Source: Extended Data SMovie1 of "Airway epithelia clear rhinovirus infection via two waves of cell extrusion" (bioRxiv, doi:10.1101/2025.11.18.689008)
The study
The authors expose confluent monolayers of the human bronchial epithelial line 16HBE14o- to rhinovirus, mainly RVA16, and use fixed staining, time-lapse imaging and inhibitors to study how the epithelium responds, including the squeezing of cells out of the layer (extrusion).

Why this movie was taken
It is the mock-infected control (no virus) for companion movies of RVA16-infected monolayers without and with JTE-013, an S1P2 receptor antagonist. Single panel, phase contrast (20x objective), with no fluorescent markers; grey levels are phase contrast only. The authors tell extruding from dividing cells by the absence of daughter cells and by a floating shape tethered to the monolayer. The printed clock runs from 00:00 to 11:55 h:min over 144 frames, about 5 min apart. Scale bar 25 µm. The treatment is not printed in the frames; it is taken from the file name and legend. How clock zero relates to the mock inoculation is not stated.

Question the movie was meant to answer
Without virus, how do cells in the monolayer behave over about 12 h, and how often, if at all, do cells leave the layer?

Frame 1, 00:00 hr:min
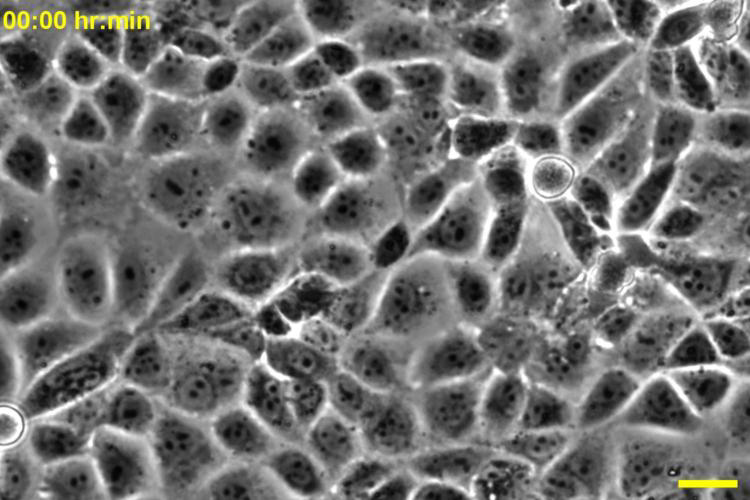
The 16HBE14o- cells form a living sheet in which each bronchial epithelial cell grips its neighbours through adherens and tight junctions and the substrate through integrins. An airway lining of this kind keeps its barrier by balancing division against loss. In other epithelia, a crowded cell makes sphingosine-1-phosphate, which acts through S1P2 on its neighbours so that they squeeze it out and the gap closes as it leaves (PMC4337653). This mock-infected layer sets the background rate of that process, against which rhinovirus-driven loss can be judged.

At clock zero the sheet is essentially confluent and most cells look healthy: they are flattened and polygonal, with nuclei holding distinct nucleoli. Packing is uneven, as small, thick, phase-dark cells sit beside broadly spread ones, so crowding and tension probably vary locally. Bright seams mark where thicker cells meet, and phase contrast cannot show whether the junctions there are sealed.

A few cells are round and refractile, including one among the crowded cells right of centre and one at the left edge. A little below the first, an irregular cell is blebbing, so its cortex is contracting strongly; it could be dying, or alive and changing shape. A round cell could be in mitosis or leaving the layer; daughters, or a tethered floating body, will decide.

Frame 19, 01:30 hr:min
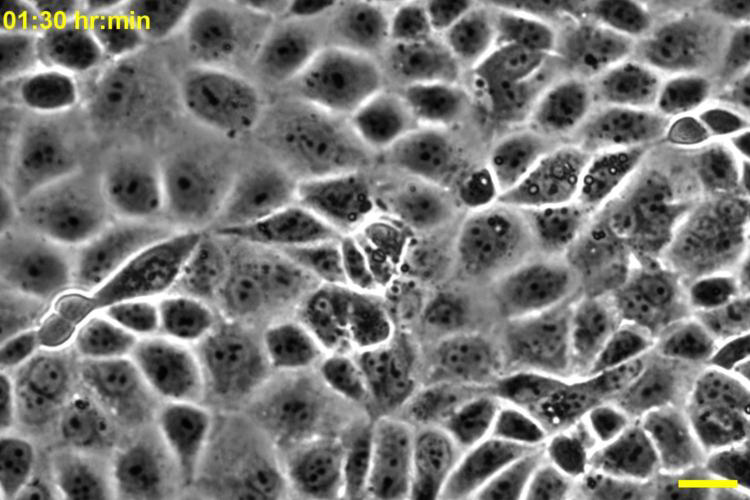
The monolayer is adding cells: three divisions finish in this interval. The round cell among the crowded cells is cleaving by 00:10 and is two daughters by 00:15. The one near the left edge is whole at 00:30 and two at 00:35. A dark, granular cell just above the first pair also splits by 00:35 without having become refractile, so full rounding is not required here. Daughters of the round cells stay paired and rounded for about an hour: by 01:30 one of the first pair has lost its bright rim, while its sister and the left-edge pair are still thick. In other epithelia, rounding comes from cortical actomyosin tension and swelling, and daughters respread as adhesions rebuild, so this slow phase is probably re-adhesion.

The blebbing cell is alive. It becomes a smooth round cell by 00:05, dims by 00:15 and spreads into a broad, flat cell by about 00:55, without daughters. Rounding can therefore reverse without loss; a mitosis that exits without cleaving or a brief loss of grip would both explain it.

The sheet is also fluid, with neighbourhoods shifting by different amounts, which stage drift alone would not produce. Near the centre, one cell rounds up on a dense cluster and now looks crumpled and irregular. It is a possible extrusion, but it has not detached. Several cells beside the first division now carry clear round vesicles, probably vacuoles, of unknown cause.

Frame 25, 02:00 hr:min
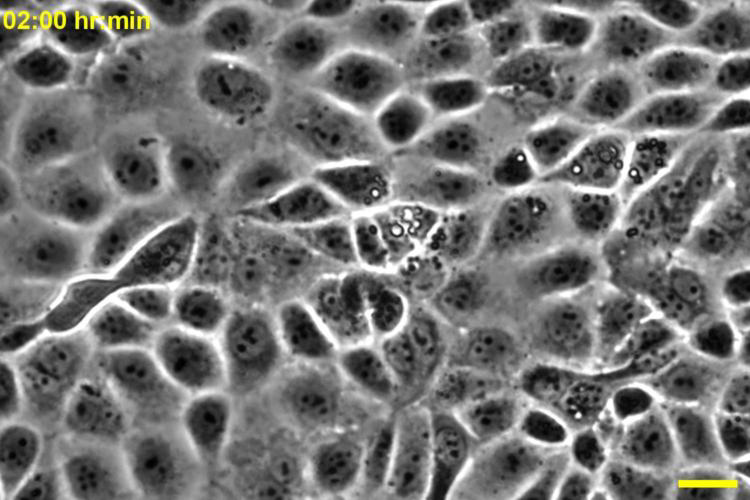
Daughters return to the sheet at very different speeds. The second daughter of the first division, still domed near the right edge at 01:30, flattens and darkens within about 10 to 15 min, probably as cell-substrate adhesions rebuild. The left-edge daughters, born about an hour earlier, are only now stretching out between their neighbours: they lie lower and elongated, with the seam between them indistinct, but keep a bright rim, so respreading is incomplete at 02:00. This division is nonetheless tissue gained rather than a cell lost.

The crumpled central cell looks less like an extrusion: it remains within the sheet as a compact patch packed with bright vacuoles, without a floating, tethered body. It may be stressed, but its fate is open.

Broad cells on the right shift and elongate while their ragged margins change from frame to frame, consistent with actin-driven ruffling and neighbour exchange. In the upper left, a large oval cell gains a brighter rim and shows a short dark bar in its nucleus. The bar has been there since clock zero and neighbouring nuclei hold similar ones, so it is probably an elongated nucleolus rather than a metaphase plate. No cell clearly leaves the layer.

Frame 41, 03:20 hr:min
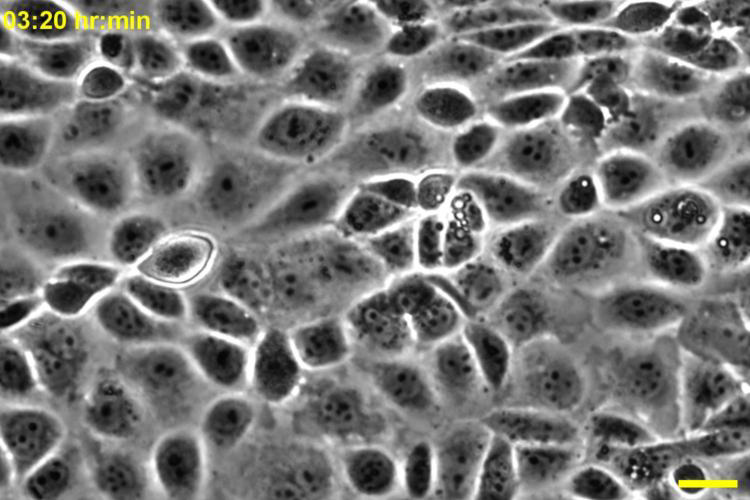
The monolayer keeps renewing itself while a few cells pull in, though none clearly leaves. In the upper right, a cell rounds by about 02:20 with ragged, partly attached margins, shows a dense central plate by 02:35, probably aligned chromosomes, and is two dark daughters by 03:05. Beside the vacuolated central cell, which stays in the sheet, a domed cell resolves into two bodies around 02:55, a probable division.

At left, the spindle-shaped cell next to the recent daughters shortens from about 02:55 into a refractile, lemon-shaped body still drawn out at its tips. It is not one of those daughters: it has lain beside them as a flat, dark spindle since clock zero, so it could be entering mitosis. Loss of substrate adhesion under cortical tension would look much the same, since interphase cells that lose part of their adhesion round by a path resembling mitotic rounding (PMC10165398). It is an exit candidate, with mitosis equally possible. A cell in the upper left corner also rounds up, its fate open.

The large oval cell remains in interphase, its dark bar lying inside a clearly outlined nucleus. Upper neighbourhoods travel farther than the lower left, so the sheet shears as it flows.

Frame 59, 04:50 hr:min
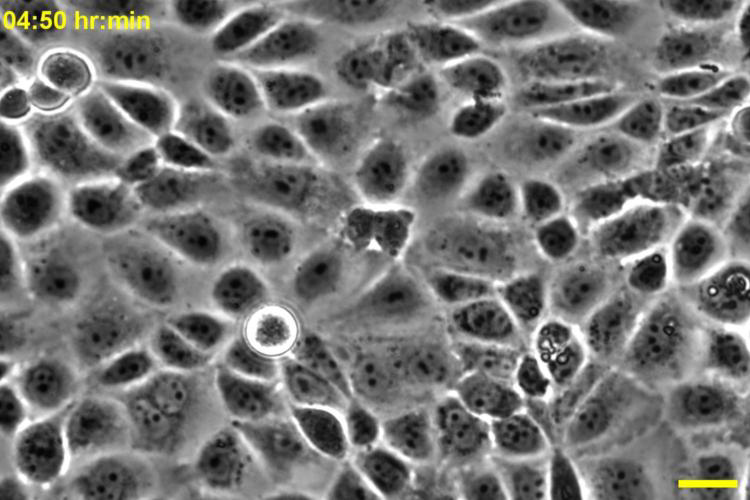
The layer gains cells quickly by mitosis, while one rounded cell becomes a serious but unproven exit candidate. The lemon-shaped cell at left contracts into a highly refractile ball by about 03:45 and stays one for the next hour, riding with its neighbours. Nearly two hours after it began to shorten it has produced no daughters. It has probably lost most of its substrate grip while remaining tethered, but a stalled mitosis would look the same, and it has not detached.

Five divisions finish around it. The rounded cell in the upper left corner splits by 03:30. An oval cell above the vacuolated cluster rounds by 03:35, divides by 03:45, and its daughters flatten within about half an hour. Below the ball, a dark cell that rounds by about 03:40 furrows at 04:10 and is two at 04:15, one daughter keeping a long thin process. At the upper left edge, one of two newly rounded cells cleaves by 04:40 into daughters that darken within minutes, while the cell touching it stays round. The large oval cell rounds around 04:20 and splits by 04:50.

The vacuolated cell persists. Neighbourhoods shift by unequal amounts, so the sheet still flows.

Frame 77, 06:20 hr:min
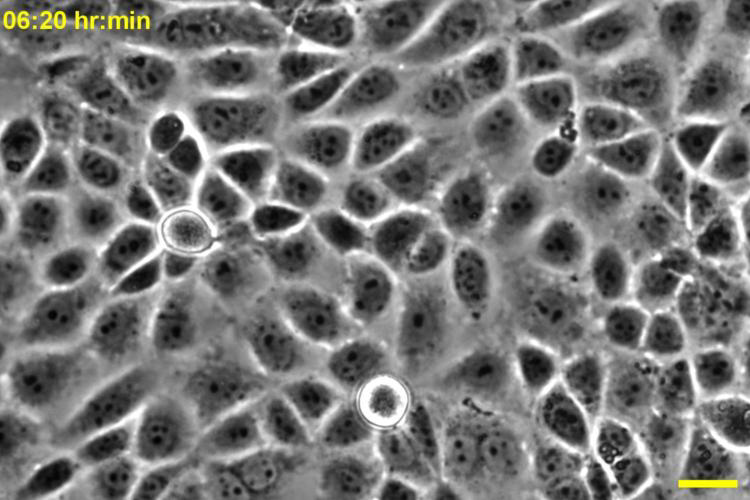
The monolayer is still gaining cells, while the exit candidate remains attached. The refractile ball, about 20 µm across, has been fully rounded for about two and a half hours without producing daughters, and it travels step for step with the neighbours beneath it. It has probably lost most of its substrate grip but keeps a residual junction or tether.

Long rounding is not by itself a sign of exit. In the upper left, the cell that has been round since about 04:20 furrows at 05:55 and is two bodies by 06:00, after more than an hour and a half; the daughters darken by 06:20. The ball has now outlasted this cell, but not by a wide margin. Just below, an oval cell divides by 05:45, and its daughters flatten between neighbours. In the lower left, a dark cell beside the daughters born at 04:15 cleaves by 05:05. The large granular cell at upper left pulls in and rounds by 06:05, still drawn out into a thin process, perhaps a retraction fibre; mitosis or exit remains open.

The large oval cell's daughters separate and respread by about 05:35. The vacuolated cell still stays in the sheet, which keeps flowing unevenly.

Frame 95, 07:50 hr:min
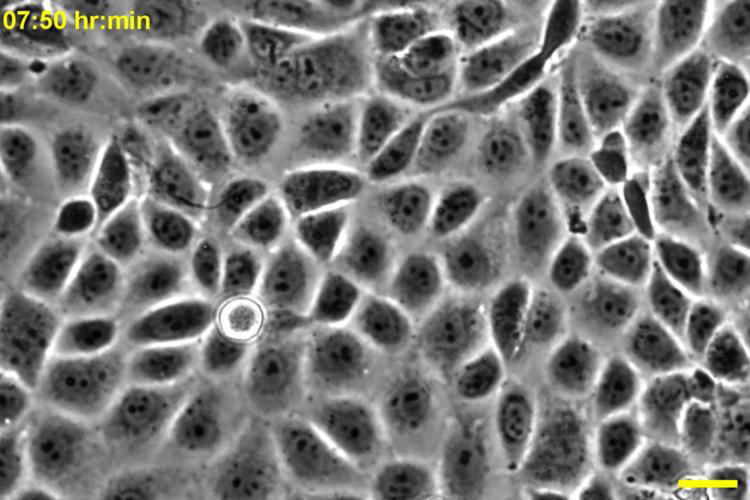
The layer loses a cell in place, while division continues around it. At the lower right, a cell holding dark droplets breaks up between its neighbours: dense clumps fill it by 06:35, it is a cluster of dark fragments by 06:45, blebs and a clear bubble swell from it by 06:50, and by about 07:05 only a shrunken, refractile remnant is left. The sequence resembles apoptotic fragmentation, though no marker proves it. The remnant stays wedged among neighbours that border it directly, with no visible hole, until the field edge reaches it around 07:50; its release is not seen.

The granular cell that rounded by 06:05 loses most of its pointed process by about 07:05 and has no daughters after about 1 h 45 min. Slow mitosis and weakened adhesion both remain possible. The older ball, carried to the lower centre by the flowing sheet, leaves the field by 07:50 still undivided, about four hours after rounding, so its fate cannot be scored.

Near the left edge, a cell rounds by 07:15, elongates by 07:35 and begins to show two parts by 07:50, probably daughters. At the upper right, a spindle-shaped cell splits by 07:35 while keeping a long tail, and a second one farther right splits by 07:45, so complete rounding is not required.

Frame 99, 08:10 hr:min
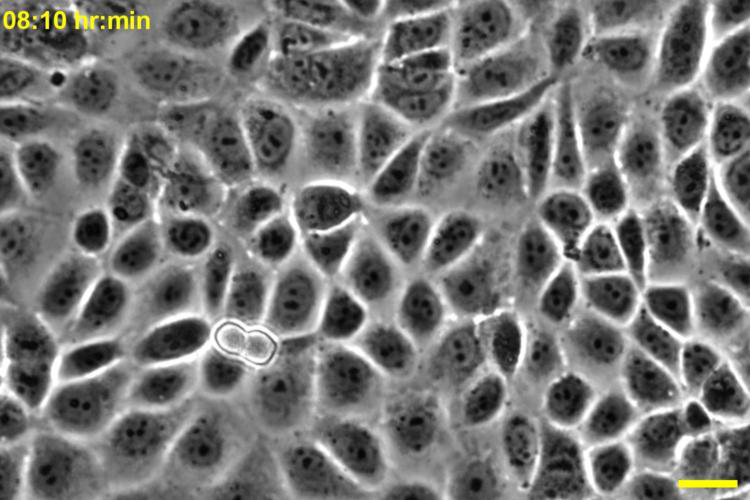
The granular cell that has been round since about 06:05 turns out to be dividing, not leaving. It elongates at 07:55, furrows by 08:00, and by 08:10 forms two joined, refractile daughters. This is a second slow mitosis, of nearly two hours, after the upper-left cell that split at 06:00. Once it began, the split took only about 5 to 10 min, in keeping with actomyosin-ring constriction after a long delay, probably in chromosome alignment. The cell had the same bright halo and granular core as the older ball, so that appearance does not separate exit from mitosis. A slow mitosis is therefore a credible explanation for the ball, though it stayed round about twice as long.

At the upper right, the dark paired bodies broaden and show internal structure again, as expected of daughters respreading. At the left edge, a broad, nearly flat cell shows a dark central band from 07:55 to 08:10, probably a metaphase plate in a cell that barely rounds; it has not yet cleaved. A lens-shaped cell above the centre thickens, its fate open. No cell visibly leaves the layer.

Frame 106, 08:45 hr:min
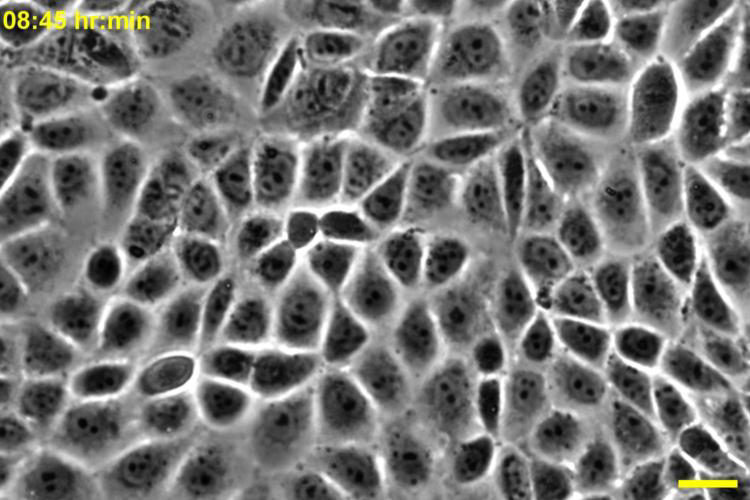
The monolayer gains more cells and visibly loses none. The lens-shaped cell above the centre proves mitotic: it pulls in to a compact body with a ragged outline by 08:30, cleaves by 08:35, and leaves two dark daughters joined at a narrow contact by 08:45. The ragged outline probably reflects cortical blebbing or retraction fibres as contractility peaks. Right of centre, a dark oval cell still whole at 08:15 is two by 08:20. Its daughters draw apart but stay compact at 08:45.

The daughters of the slow mitosis lose their bright outline by about 08:35 and show nucleoli again by 08:45, so the long delay did not prevent exit from mitosis, nuclear reassembly or respreading. That strengthens the slow-mitosis reading.

Beside them, an elongated cell shortens into a smooth, refractile oval from about 08:30, and a large cell at the upper right thickens. Either could be entering mitosis or loosening its adhesion. The sheet continues to flow.

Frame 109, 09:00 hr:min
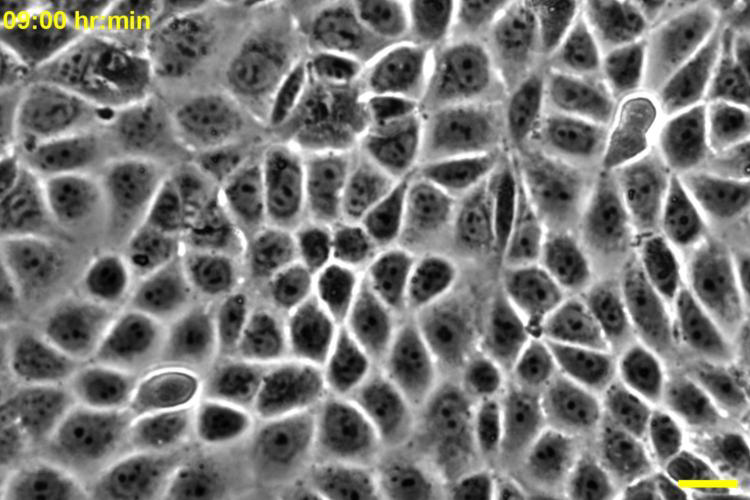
The large, thickened cell at the upper right proves to be dividing rather than leaving. It carries a dark transverse band at 08:45 to 08:50, probably aligned chromosomes, and becomes a smoother oval by 08:55. By 09:00 it pinches at the waist into two still-joined lobes, one rounded and the other tapering toward its neighbours. The furrow appears within one 5-minute step, as expected of a contractile actomyosin ring. The tapered end suggests that some anchorage persists, so rounding is again incomplete.

Above the centre, the daughters born at about 08:35 respread quickly: one regains internal texture by 08:55 and both by 09:00, as they fit back among their neighbours. The pair right of centre also shows clearer internal structure, consistent with rebuilding nuclei.

The refractile oval at lower left remains whole and keeps its strong bright rim after about 30 min, so mitosis and weakened adhesion both remain possible. No cell visibly leaves the layer.

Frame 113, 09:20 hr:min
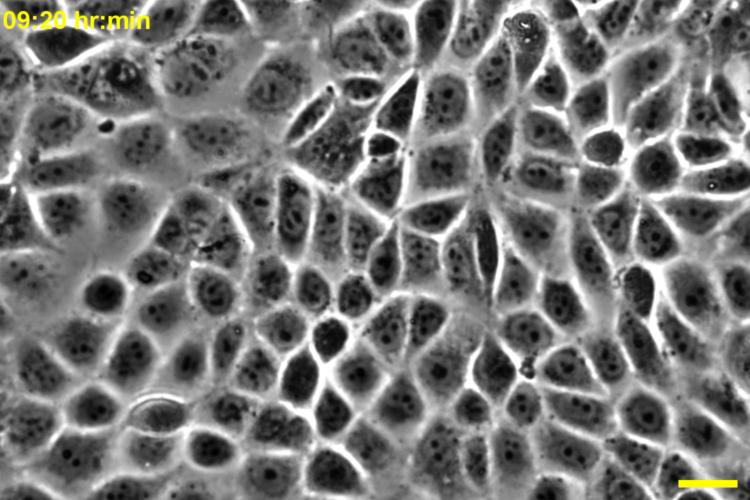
The dividing cell at the upper right completes its split into two daughters, which return to the sheet at different speeds. By 09:05 the tapered daughter is already a low, dark wedge while its sister is a refractile ball. The ball loses its bright rim only over the next 15 min and is still compact at 09:20. The wedge probably kept more of its anchorage through mitosis, whereas the rounded sister must rebuild adhesions.

The refractile oval at lower left dims from about 09:10 and lengthens into a lower, lens-shaped body, still without daughters. Lengthening before cytokinesis or a partial regain of grip would both look like this, so its fate stays open.

Right of centre, an elongated cell shortens into a dark, ragged-edged oval, and a teardrop cell near the centre rounds and thickens. Either could be entering mitosis. Flow also carries in, from the top, a granular, blebbed body seated on a tapered cell. It may be dying or shed, but its origin lies out of view. No cell visibly detaches.

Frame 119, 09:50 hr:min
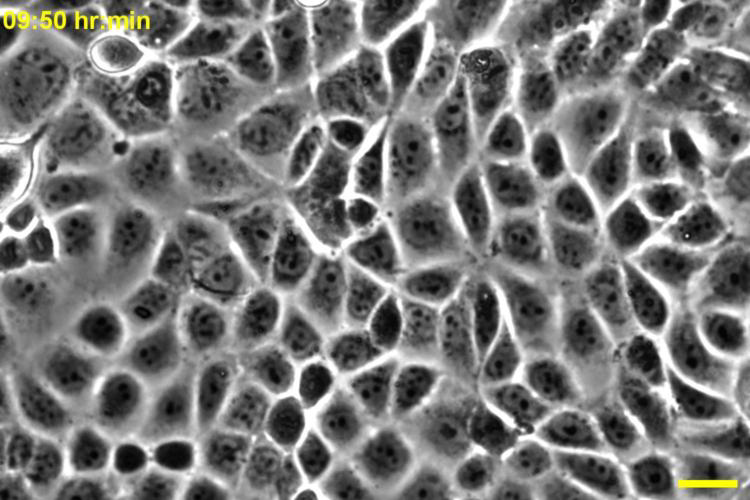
The refractile oval at lower left proves to be in mitosis. Its dimmed, lens-shaped form at 09:20 to 09:25 was probably elongation before cytokinesis. It pinches into two lobes by 09:30, about an hour after it began to round, and the daughters are compact and dark by 09:40. They remain linked by a narrow contact at 09:50, perhaps a midbody bridge.

At the upper right, the rounded daughter restores nucleoli and a polygonal outline by about 09:45, so it reintegrates, though later than its wedge-shaped sister. The ragged oval right of centre regains internal texture without daughters, weakening the mitosis reading, while the teardrop cell stays compact and whole.

In the upper left, a dark, elongated cell contracts into a refractile teardrop by 09:30, then a near-sphere. A large, highly refractile cell with a drawn-out tail enters at the left edge by about 09:40. Both could be mitotic or loosening their adhesion. The blebbed body at the top stays attached, and no cell visibly detaches.

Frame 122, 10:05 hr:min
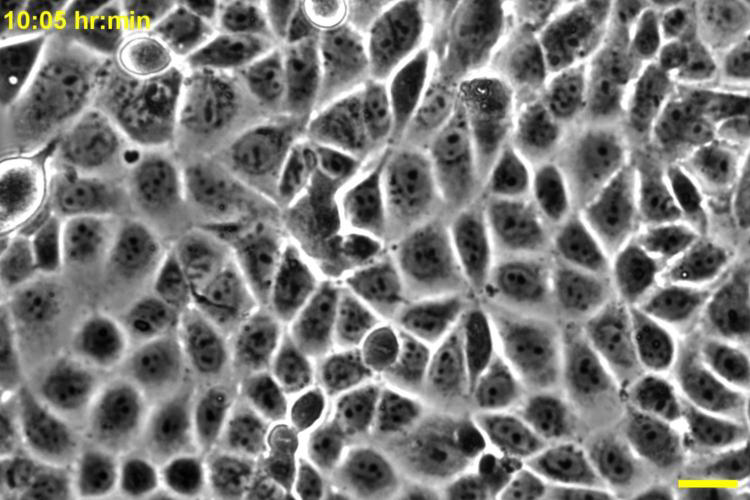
The monolayer adds two more cells by division. Below the centre, an oval cell carries a faint transverse band, probably aligned chromosomes, is still whole at 10:00, and pinches into two joined lobes by 10:05, a furrow formed within one 5-minute step, as expected of contractile-ring closure. Above it, the compact cell near the centre rounds up and also shows a faint transverse band by 10:05, so it is likely in metaphase.

Lower right of centre, a dark cell with ragged margins is two bodies by 09:55, each with a dense bar, probably the separating chromosomes. One daughter settles against a broad neighbour. The other lies by 10:05 against a small lobed fragment that was there before the split, so this is a division rather than apoptotic break-up.

The small pair near the left edge flattens and regains texture, whereas the lower-left daughters remain compact. The refractile upper-left cell and the tailed cell at the left edge stay undivided and attached, so their fates remain open. On the right, cells mainly shift together, and no cell clearly floats free.

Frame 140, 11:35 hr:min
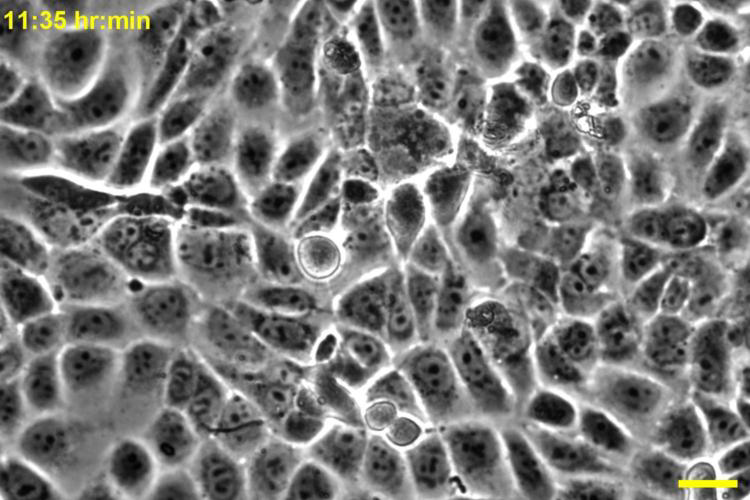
The monolayer renews by a burst of mitoses, and several cells that might have been leaving prove to be dividing. The refractile upper-left cell pinches in two by 10:20 and its round neighbour by 10:50; their daughters flatten into long, dark cells. A bright ball that entered at the top splits at 10:15, and one daughter sits bright on top of the other for about 40 min before darkening. The central metaphase cell is two bodies by 10:25. A dark cell above it is a sphere from about 10:50 and two joined daughters by 11:30. A cell just left of it splits by 11:20, and one beside the blebbed body by 10:50.

The tailed left-edge cell, with as bright a halo as any exit candidate here, blebs at 10:45 and becomes three refractile lobes by 10:50. They darken and spread, with a nucleus visible again by 11:10, so this is division, perhaps into three, after more than an hour of rounding.

One small, granular cell left of centre goes the other way: its visible area falls from about 120 µm² at 10:40 to about 55 µm² at 11:35 as neighbours crowd it, a candidate loss without a floating body.

Flow brings in broad, granular cells and a refractile, fragmented body at the upper right, probably dying or shed. Another cell rounds centrally by 11:35.

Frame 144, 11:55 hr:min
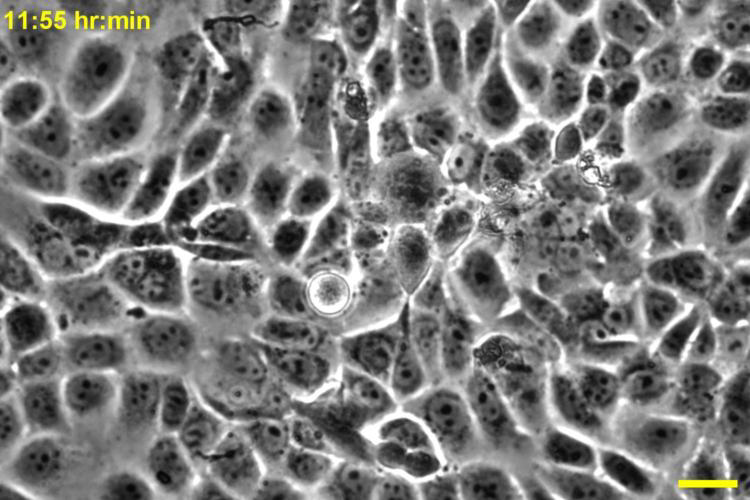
The movie ends with the mock-infected layer still renewing by mitosis, and with one small cell disappearing from view. The granular cell left of centre, followed for about three hours as a distinct cell, keeps shrinking between its neighbours: about 55 µm² at 11:35, under 20 µm² at 11:50, and only a bright sliver at 11:55. Neighbours have closed over its place without a hole. Nothing floats above it, so it may have been squeezed out, sunk beneath the layer or simply been overlapped; phase contrast cannot tell.

The two joined daughters below the centre lose their refractile outline by about 11:50 and lie dark and lower against a neighbour. They remain compact and touching, so respreading is incomplete. The central round cell becomes a brighter, smoother sphere without daughters; after some 20 min it could be mitotic as easily as leaving. Right of centre, cell margins ruffle and shift within 5 min, showing active protrusion.

Over about 12 h, divisions far outnumber losses. The cell that fragmented from 06:35 and this vanishing one are probable or possible losses, and the undivided ball left view, so background loss looks low but is not zero.

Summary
The 16HBE14o- monolayer behaves as a crowded but fluid sheet that renews itself mainly by mitosis. Cells pull in, probably under cortical actomyosin tension with weakened substrate grip, furrow within one or two 5-minute steps, and leave daughters that respread over about 10 min to more than two hours. Around thirty divisions are visible, from 00:15 to 11:30. Several suspected exits proved to be mitoses: cells that stayed round for more than an hour and a half before splitting at 06:00 and 08:00, and a very refractile, tailed cell that gave three spreading lobes at 10:50. Loss is rarer. One cell fragments in place from 06:35 and leaves a refractile remnant among its neighbours, probably by apoptosis. One small granular cell shrinks from about 120 µm² at 10:40 to a sliver at 11:55 as neighbours close over it. A refractile ball, round from about 03:45, left view undivided by 07:50. Neighbourhoods shift unequally throughout, yet the sheet stays essentially confluent. One round cell remains unresolved at 11:55.

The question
The movie answers this largely. Without virus, cells mostly stay in the layer, shift among their neighbours and divide; divisions far outnumber losses. I saw no complete extrusion from rounding to a floating, tethered cell over a closed gap. The clearest loss is the fragmenting cell of the 07:50 note (06:35 to 07:05); the vanishing cell of the 11:55 frame is a possible one, though it may only have been covered. The undivided ball (04:50 frame) is weaker evidence, because cells with the same halo at 08:10 and 10:50 divided, so roundness and brightness alone do not mark exit. Other blebbed bodies came from outside the field. Background loss is therefore low but not zero. Flow changes the sampled cells, so no reliable rate follows, and this control alone cannot show what virus or S1P2 does.

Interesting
Mitotic timing varies widely. Some cells divide within 10 to 15 min of rounding, at least two took more than an hour and a half, and the ball exceeded that. This could reflect spindle-checkpoint delays in an immortalised line, or imaging stress; strong light is known to prolong mitosis in fluorescence imaging (PMC10620154). I am confident of the variation, not its cause. Histone and tubulin reporters, with lower light exposure, would test it.

Some cells divide while still anchored. The upper-right cell at 09:00 kept a tapered end, and that daughter was low by 09:05, while its sister took until about 09:45 to reintegrate. Spindle-shaped cells at 07:35 and 07:45 also divided with their tails in place. Retained adhesions may speed re-entry into the sheet; moderate confidence, as only one pair allows a direct comparison. Paxillin and E-cadherin imaging across many divisions, with integrin perturbation, would test it.

A cell can disappear without floating away. The shrinking cell of 10:40 to 11:55 lost its visible area smoothly, unlike the fragmenting cell. Neighbour overlap, downward delamination or slow squeezing could each do this; low confidence in which. Confocal stacks with a membrane marker would show where it went.

The confluent sheet flows and shears. Unequal displacement makes real motion likely, although stage drift may add to it. Division, crowding or an unseen free edge could drive it. Tracking against fixed substrate beads, with and without division or myosin blockade, would separate these.

